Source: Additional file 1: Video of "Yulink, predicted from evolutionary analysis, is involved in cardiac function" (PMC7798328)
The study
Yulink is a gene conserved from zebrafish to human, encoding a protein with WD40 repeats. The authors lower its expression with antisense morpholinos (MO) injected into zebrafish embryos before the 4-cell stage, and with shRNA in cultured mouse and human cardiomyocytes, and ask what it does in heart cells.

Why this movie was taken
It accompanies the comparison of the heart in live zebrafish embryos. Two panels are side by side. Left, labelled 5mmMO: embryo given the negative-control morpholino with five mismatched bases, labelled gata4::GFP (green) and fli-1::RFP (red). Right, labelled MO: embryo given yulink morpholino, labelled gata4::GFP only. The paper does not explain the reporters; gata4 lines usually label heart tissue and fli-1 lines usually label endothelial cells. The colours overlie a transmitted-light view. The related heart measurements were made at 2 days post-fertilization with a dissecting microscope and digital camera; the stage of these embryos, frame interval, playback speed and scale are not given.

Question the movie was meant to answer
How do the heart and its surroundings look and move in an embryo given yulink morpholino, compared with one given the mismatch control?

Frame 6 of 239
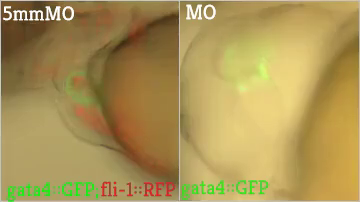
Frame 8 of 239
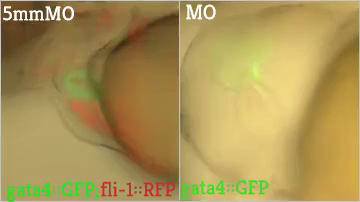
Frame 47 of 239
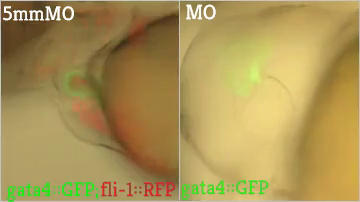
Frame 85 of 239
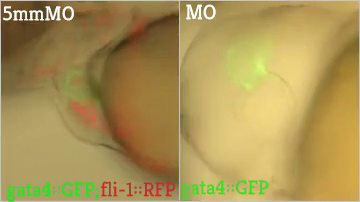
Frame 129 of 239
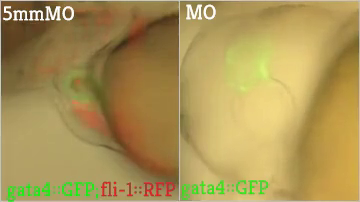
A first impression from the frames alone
Two near-regular rhythms slip past each other by one full beat in the morphant heart. Seen: the strand shortens 13 times, about every 18.7 frames, and the gata4::GFP region makes 14 excursions, about every 17.3 frames. The GFP region follows by three frames at first (5 and 8), coincides near 79, leads by about three near 112–115 and five near 148–153, then falls about half a beat behind near 172–181 and follows by four at 229–233. Near 164–168 it moves while the strand is smooth and extended. Inference: the ventricle follows its own, slightly faster rhythm, as in atrioventricular dissociation. This differs from simple slowing or a fixed-ratio block, and the background does not mention it. The comparison lies within one panel, so playback speed cannot produce it. Possible causes include failed conduction across the atrioventricular canal, stretch from the swollen sac, or altered calcium handling. Chamber identities are inferred, and only one embryo is shown.

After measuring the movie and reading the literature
Unsynchronised film layers mimic a heart rhythm defect
The two slipping rhythms in the knockdown fish heart appear because glowing and ordinary-light films that were not in step were laid over each other; in the ordinary-light film, heart wall and strand beat together 13 times out of 13.

First, what cannot be tested: no raw recordings exist here, so how the films were made is inferred. One morphant and one control were available.

A fish heart's atrium and ventricle normally beat one-for-one. The first reader saw a strand beside the morphant heart contract 13 times while the green ventricle moved 14 times, and proposed a lost electrical link.

The counts and the slip are right. Strand period is about 18.5 frames, green about 17.3. Green starts two frames late and ends twelve early, most of this after frame 149.

But this compares transmitted light with fluorescence, and the ventricle appears in both. Its dark transmitted-light outline swings outward at every beat. That outline follows the strand in 13 of 13 beats: ten onsets identical, three later by 2-3 frames, about one image step. Green excursions follow the same path, within 0-5 pixels. Yet in four selected beats the outline is displaced while green rests, and in four others the reverse. One wall cannot occupy two places in one exposure. Not all is clean: one of the green traces keeps a weak correlation with the outline (0.19).

The control is the stronger test. In 239 frames its blue channel, carrying transmitted light, completes 28.8 cycles, red 31.3 and the green wall 33.0. Within the blue or red layer, atrium and ventricle stay half a cycle apart at all seven time points checked. Between layers, red slips 1.84 cycles against blue. Chambers are locked; layers are not. Green there is weak, so the argument leans on red and blue.

The best explanation is films that were not in step, superimposed without matching cardiac phase. Consecutive recording or unequal frame rates would do this; neither is shown. The paper names a dissecting microscope and digital camera and describes no simultaneous recording. It cites the video for heart rate, and Figure 2c gives one rate per embryo. Supplement text adds nothing on chamber rhythm; its images would not open.

The nearest paper opened, a review of optical gating, says channels acquired one after another from a beating heart can be co-registered computationally. Real zebrafish AV block exists, such as 2:1 block in popdc1 mutant hearts, but is not shown here.

So this movie gives no evidence of dissociation in this morphant; within transmitted light its ventricle and strand are coupled in 13 of 13 beats, with any delay unresolved below 2-3 frames. Slower beating than the control remains visible within that layer (18.5 against 8.26 frames) if both panels play at one speed. Timing between colours in this movie should not be interpreted.

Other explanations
1. True atrioventricular dissociation, about 1%. For: 13 against 14 beats, periods 18.5 and 17.3. Against: outline and strand agree in 13 of 13 beats; green leaves its own wall; the control's layers slip although its chambers stay locked within a layer.
2. The outline is dragged passively by the atrium and green shows the true ventricular beat, about 1%. For: the yolk edge also shifts at each strand beat. Against: a dragged ventricle would carry its GFP; green stayed put in 4 of 4 outline-only beats.
3. Compression or dropped frames, about 1%. For: 102 distinct images in 239, block-coded colour, irregular steps at 211-213. Against: both layers update on the same clock, and three control periods are similar in both halves (blue 8.34/8.26, red 7.64/7.52, green 7.08/7.18).
4. Fixed-ratio or Wenckebach block: very unlikely; green beats outnumber strand beats.

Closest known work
PMC4263077 (passages read), nearest: review of optical gating; says independent fluorescence channels acquired one after another can be co-registered computationally. Same: multi-channel films of a beating heart need matching phase. Differs: here the layers are not matched, and the slip mimics arrhythmia. Nothing biological is left as new.
PMC10969970 (passages read): genuine 2:1 AV block, 23 of 38 popdc1 mutant versus 6 of 30 wild-type adult hearts. Differs: fixed-ratio block, real recordings ex vivo.
PMC10126419 (passages read): chamber-specific rates in embryos at 2 dpf; two drugs make the ventricle slower than the atrium. Differs: here the supposed ventricle would be faster.
PMC7798328 (source): no chamber comparison.

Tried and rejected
Went against or weakened the reading: outline-left-green correlation 0.19 is reached by only 3.1% of shifts; BF beat phases in the green cycle are uneven (mean resultant 0.31, 12 beats), because little more than half a cycle of slip is spread over the last third; the green-blue control phase is not smooth (0.90 then 0.79), unlike red-blue; the outline peak at frame 80 is weak (0.97 SD, missed by the peak threshold); control period maps by red-minus-green include 20 bins at 7.2 and 9 at 8.2 of 449.
Rejected traces: pericardial and right-wall control traces (power 0.13-0.23); raw green_AVC, contaminated by red (7.59), replaced by a residual trace (7.22). Extra threshold crossings at 218 (strand) and 85 (yolk) were not counted as beats; the strand one may be overlay bleed.
Test cannot be run: raw, separately timed recordings. Seven literature searches gave no report of this case.

